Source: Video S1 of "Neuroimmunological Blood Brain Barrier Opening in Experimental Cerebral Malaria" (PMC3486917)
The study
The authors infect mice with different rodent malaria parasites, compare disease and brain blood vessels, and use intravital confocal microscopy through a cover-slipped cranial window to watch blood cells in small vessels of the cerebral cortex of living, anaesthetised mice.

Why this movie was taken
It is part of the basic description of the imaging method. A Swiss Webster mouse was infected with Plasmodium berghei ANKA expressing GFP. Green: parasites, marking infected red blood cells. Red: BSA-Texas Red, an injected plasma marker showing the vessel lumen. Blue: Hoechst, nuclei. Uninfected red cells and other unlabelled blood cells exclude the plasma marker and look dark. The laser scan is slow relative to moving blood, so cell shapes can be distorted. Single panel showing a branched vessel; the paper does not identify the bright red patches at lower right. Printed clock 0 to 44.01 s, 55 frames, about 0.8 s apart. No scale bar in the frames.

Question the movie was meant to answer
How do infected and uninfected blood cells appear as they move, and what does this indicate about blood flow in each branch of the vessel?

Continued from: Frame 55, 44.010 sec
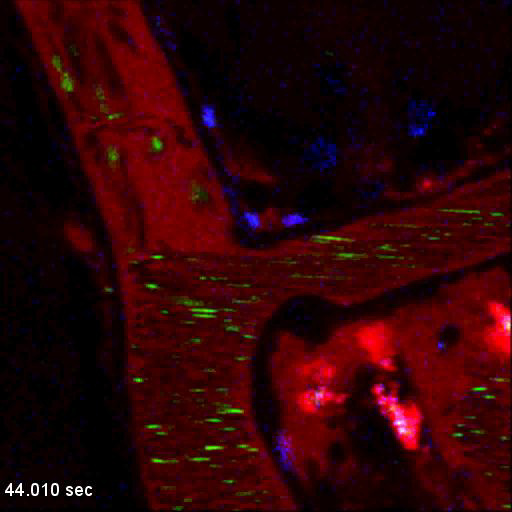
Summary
A slow upper branch joins a fast stream that runs from the trunk into the right-hand branch. Directions assume a downward scan. From 0 to 44.01 s, the trunk and right-hand branch carried dense, fast blood, with infected cells as thin dashes and uninfected cells as fine dark striations. The upper branch held more plasma and fewer cells. Its blood probably rocked: it moved toward the junction, then jerked briefly back about every 0.2 s, cutting or flattening cells across the lumen.

Between surges, some cells registered as round (13.855 s), while others travelling roughly with the scan were stretched (9.780, 13.040, 42.380 s). Infected cells kept to the same lanes from frame to frame, one at mid-lumen (8.965 to 20.375 s) and one near the far wall (20.375 to 34.230 s), so each is probably a single cell making little net progress. Other wall cells crept toward the junction (3.260 to 8.965 s), and comet-shaped cells appeared to be caught accelerating into the right-hand branch (27.710, 39.120 s). The two-speed pattern persisted throughout, and no firm adhesion was shown.

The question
Infected cells appear as GFP-bright bodies or streaks and uninfected cells as dark profiles or tracks. Both change shape with local motion, so shape reports flow rather than infection or real deformation. Thin dashes and fine striations indicate fast blood in the trunk and right-hand branch. Round or stretched bodies with dark tracks indicate slower, pulsed flow in the upper branch, with weak net drainage.

The movie answers clearly for this contrast (0.000, 8.150, 13.855, 44.010 s). It answers only partly for direction. Nearly all long infected streaks in the right-hand branch (63 of 64 measured) tilt as cells leaving the junction would, so the trunk probably supplies most of that flow; reversing the assumed scan would reverse this. Absolute speeds need a scale bar and the scan timing. Tethering cannot be excluded, because one cell can look different in each frame.

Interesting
1. The upper branch seems to rock rather than simply flow. The far-wall cell registers farther downstream the longer it is since the last surge, then resets upstream. The vessel wall shows no matching jog, so blood rather than tissue probably moves. Surges about 0.2 s apart, near 290 per minute, resemble a heartbeat; 236 to 284 was measured in other anaesthetised mice (PMC8222234). Pressure pulses entering a poorly draining branch, or an obstruction upstream, could cause it. I am fairly sure of the pulses, moderately of the reversal, and unsure of the cause. Fast line scans with ECG, and imaging farther upstream, would test it.

2. One infected cell stays near the far wall for about 14 s, possibly longer. Sluggish edge flow, slow rolling or a loose tether could each explain it. Its persistence is fairly clear, but tethering is uncertain. Fast imaging and blocking adhesion molecules would separate these.

3. In the neighbouring plasma-labelled space, a dark profile carrying a Hoechst spot stays in nearly the same place while its outline changes (0.000 to 44.010 s). It could be an adherent or crawling leukocyte, or a perivascular cell if that space lies outside the lumen. My confidence is low. Leukocyte-specific labels, an endothelial marker and longer z-stacks would identify it.

